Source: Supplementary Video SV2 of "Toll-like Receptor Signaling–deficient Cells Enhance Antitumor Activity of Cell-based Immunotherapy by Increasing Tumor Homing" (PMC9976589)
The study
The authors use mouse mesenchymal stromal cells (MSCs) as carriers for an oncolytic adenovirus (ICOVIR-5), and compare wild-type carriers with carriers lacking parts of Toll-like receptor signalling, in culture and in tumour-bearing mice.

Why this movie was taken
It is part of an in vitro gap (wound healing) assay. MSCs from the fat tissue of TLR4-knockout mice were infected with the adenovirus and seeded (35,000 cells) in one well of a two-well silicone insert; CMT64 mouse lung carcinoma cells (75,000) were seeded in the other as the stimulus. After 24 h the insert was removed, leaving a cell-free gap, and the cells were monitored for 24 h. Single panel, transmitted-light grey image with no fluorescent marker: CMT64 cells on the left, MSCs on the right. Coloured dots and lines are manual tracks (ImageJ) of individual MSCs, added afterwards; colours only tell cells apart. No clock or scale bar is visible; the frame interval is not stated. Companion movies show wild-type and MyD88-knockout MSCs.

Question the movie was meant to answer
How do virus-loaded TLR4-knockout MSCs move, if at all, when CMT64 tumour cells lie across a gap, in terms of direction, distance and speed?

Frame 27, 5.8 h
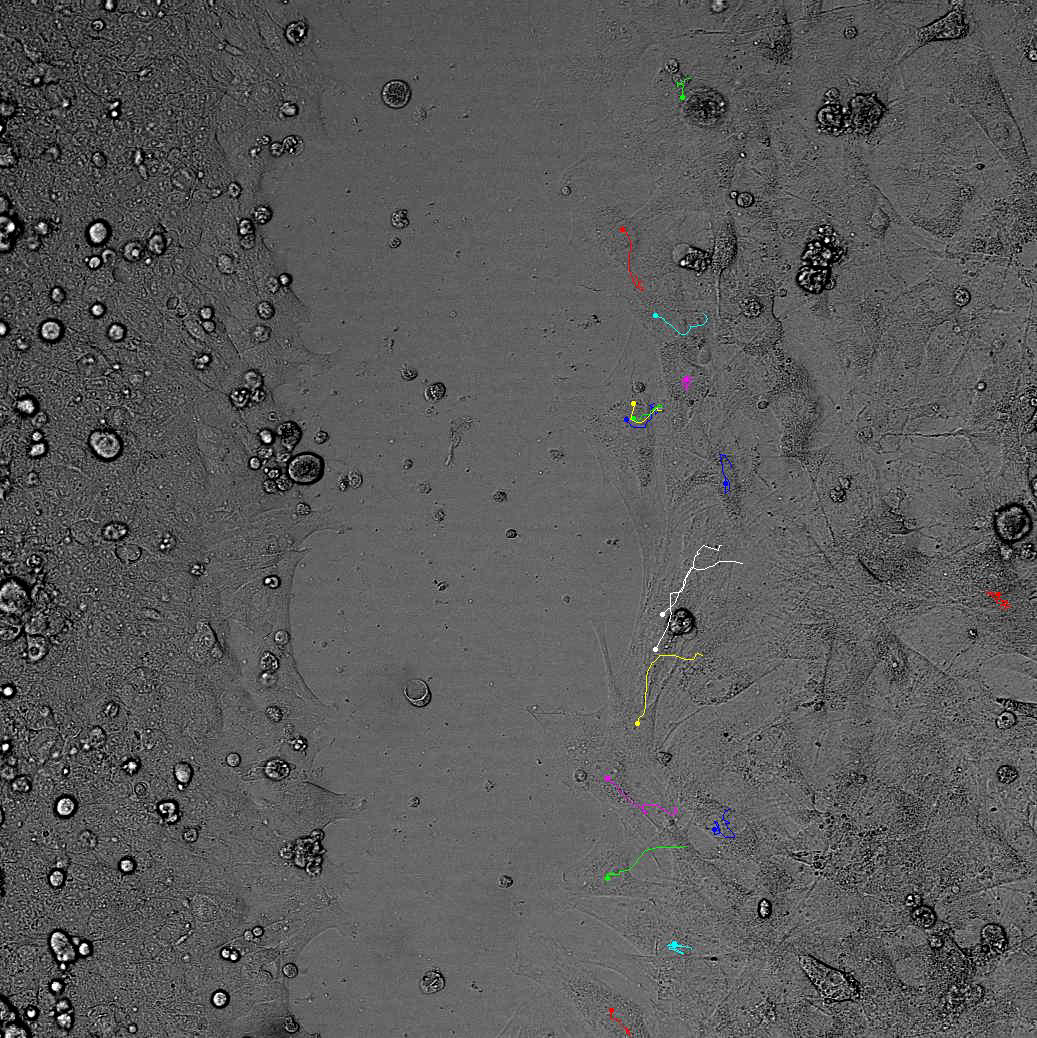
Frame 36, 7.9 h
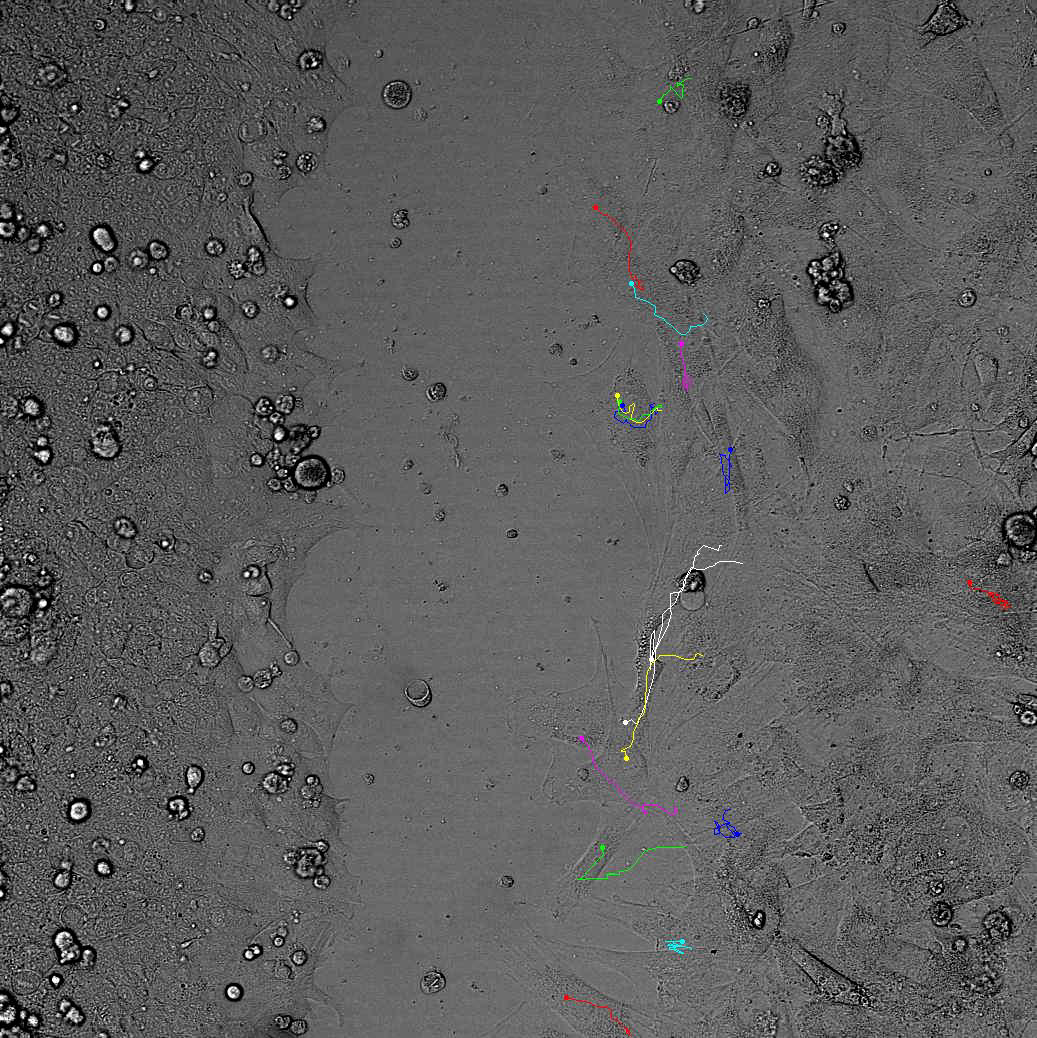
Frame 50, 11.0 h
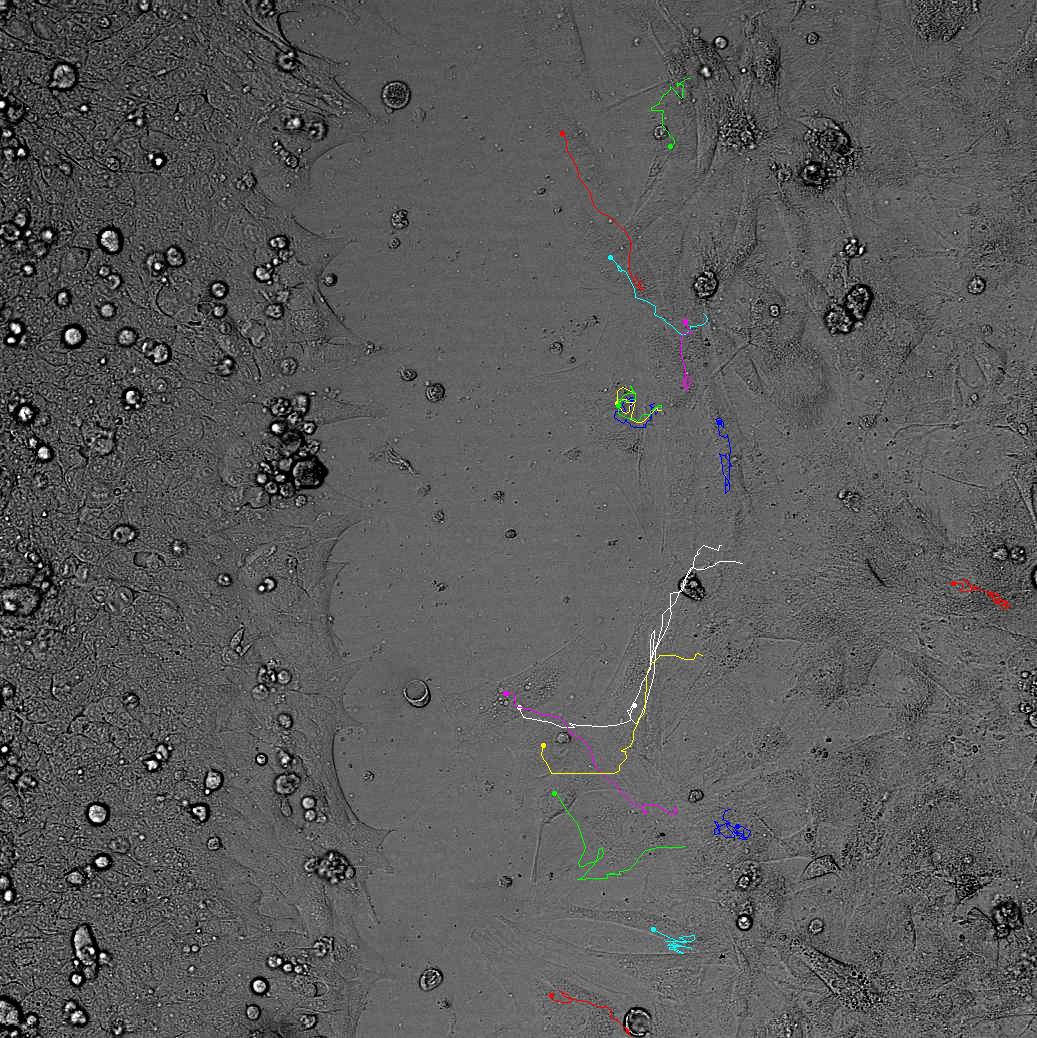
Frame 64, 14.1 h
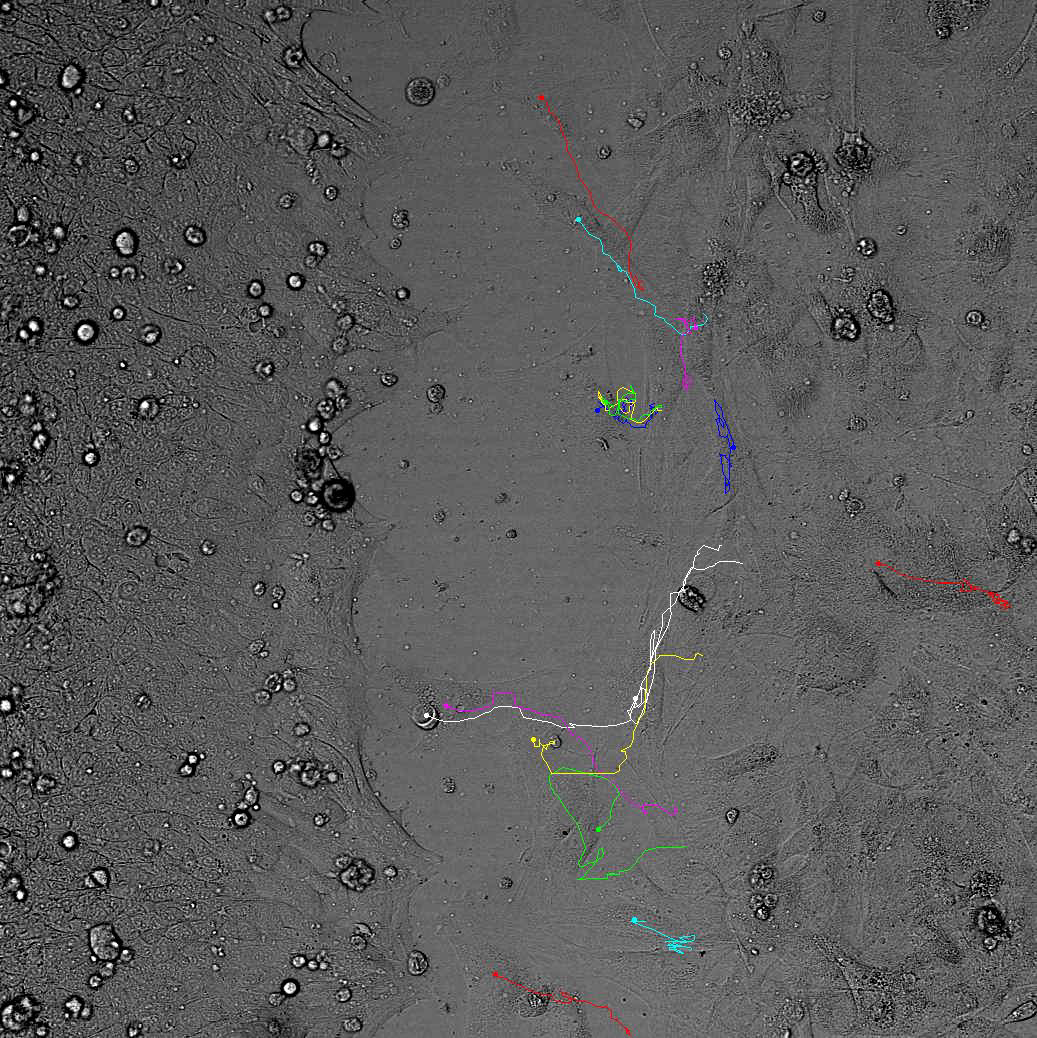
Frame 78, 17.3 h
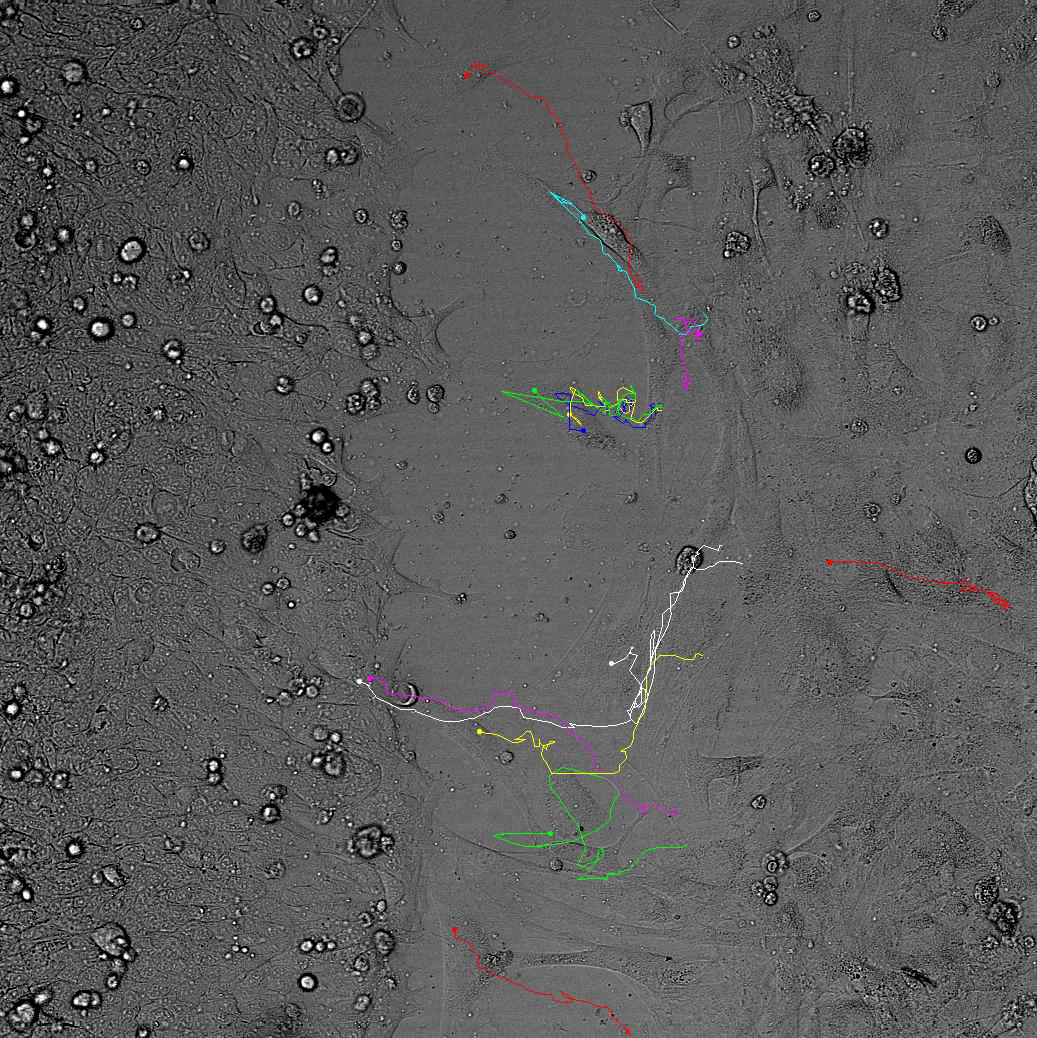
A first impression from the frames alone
Several MSCs reuse one lane, the last about 8 h after the leaders. Seen: two similarly marked MSCs and a neighbour slide down nearly the same edge-parallel lane. The leading pair then turns into the gap and reaches the tumour border by 17.3 h. The late zigzagging cell waits near the corner, and from about 22 h its path merges with the leaders' old lane and ends at the same stretch of border; the follower also ends close by. Inference: leaders could leave fibronectin, retraction fibres or migrasome-like deposits that later cells read, or all could be drawn to one local hot spot on the tumour border. This revives the path-following idea that the notes weakened at 14.1 h.

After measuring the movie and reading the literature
Shared stem-cell path is partly duplicated track marks
What looks like several stem cells filing down one path to the tumour cells is probably in part two hand-placed markers on the same cell, and the one clear latecomer takes its own route and joins the old path only near the tumour edge.

The test that trail-reading needs most, staining or removing a trail, cannot be run on this movie. The next, that the markers are different cells, came out against it by eye for 2 of the 3 markers in the lane. The overlap tests are mixed.

The first reader saw several mesenchymal stromal cells use one lane: down the margin, across the gap, onto one stretch of tumour border, with a last cell repeating the route hours later. Part of this is there. Three markers slide down one edge-parallel strip in frames 16-38. Two bodies cross one corridor in succession, in about frames 25-70 and 80-108. Drift and repeated frames are ruled out.

In frames 30-36 one conspicuous granular spindle lies in the strip, with one white marker on its body and the other on its front process. In frames 36-42 the leading white marker moves sideways onto a cell already in the gap. That cell carries the magenta marker, which never used the strip. White stays at its rear until frame 46, then from frame 52 both ride its front, 12-22 px apart. The 'leading pair' is most simply one cell. A two-lobed body in frames 44-58 leaves a second, closely following cell possible. Yellow is displaced along a straight line with no obvious body beneath it, and later sits on or near a carried particle.

The late cell is real. It leaves the corner upward, runs on average 33-45 px from the earlier paths over the inner gap, and comes within 10 px only near the border. Unrelated tracks placed at its entry end that close in 8-13% of cases: uncommon, not exceptional.

In the companions, one MyD88-/- cell retraces an earlier one at a median of 11 px, but 15% of transplanted placements do as well. One result goes against pure chance: 7 of 8 neighbouring pairs converge near the exit, mirror test p=0.002 over three movies, though 0.125 in this movie alone. It was post hoc, on hand-picked tracks, some of unsafe identity, and its cause is untested.

The paper plots the lane in Fig. 3C without comment in the passages I read, and re-centres trajectories in Fig. 3D. The nearest published result is trail-following by cancer cells on fibroblast tracks; nothing new is established here. I judge the lane reuse to be mainly a manual-tracking artefact plus ordinary directed crossing (about 65%). Convergence near the border is the one reading worth a blinded re-track.

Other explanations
1. Two genuine leaders travelling as a tight pair, about 15%. For: two granular lobes in frames 44-58, and white-magenta spacing of 37 px at frame 44. Against: a single outline by eye, and both markers on the front lobe by frame 52. Untested: no nuclear label.
2. Local hot spot on the tumour border (attractant, protrusion, pulling), about 12%. For: the late cell converges only in the last third, and exit convergence in 7 of 8 pairs. Against: post hoc on hand-picked, overlapping pairs; identity-suspect tracks included; p=0.125 in this movie alone. Cause untested.
3. Matrix, retraction-fibre or migrasome trail, about 8%. For: such deposits are known from MSCs; the MyD88-/- retrace at 11 px. Against: the late cell is 33-45 px off the old paths over the inner gap, and the retrace is matched by 15% of null placements. No trail stain exists, so its absence was not tested.
4. Contact guidance along the margin: not an alternative but a component of the best explanation for the vertical strip; cells there are elongated along the edge. Untested.
5. Stage drift or repeated frames: excluded.

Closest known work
Nearest, opened by search words: PMC10431708. Cancer-associated fibroblasts, and mesenchymal stem cells too, leave beta5-integrin membrane tracks that later cancer cells follow. Same: path reuse after mesenchymal cells. Differs: tracks stained and removed, and the followers were cancer cells.
PMC8257581 (opened): MDCK cells leave fibronectin/laminin footprints that shape later movement. Differs: epithelial cells on micropatterns.
PMC9926842 (opened): human MSCs leave migrasomes on retraction fibres, which attract haematopoietic cells. Differs: readers.
Abstract only: PMC10198726, PMC9091308, PMC4799373 (fibroblasts moving tangentially along a wound edge).
Left as new: nothing established. MSC-after-MSC retracing is not shown here.

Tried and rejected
- Automatic following of the two white dots merged them and then stuck on a line crossing in frames 37-71; leading-white positions were read by eye from enlarged frames and from the finished line, so the identity judgement is not blind.
- The lane kymograph (right) was saturated; not used.
- Corridor kymographs show the visible leader, so the second stripe is credible; how often two crossings would share a corridor was not tested.
- Cross-movie null mixed steep and shallow tracks; the mirror test replaced it. Both went against a pure chance reading and are reported above; both were made after seeing the tracks. With wider entry limits the mirror test stays at p=0.006 (12 pairs) and 0.003 (38 pairs).
- The MyD88-/- retrace did not beat transplanted tracks (15%).
- Micrometre conversion not used.

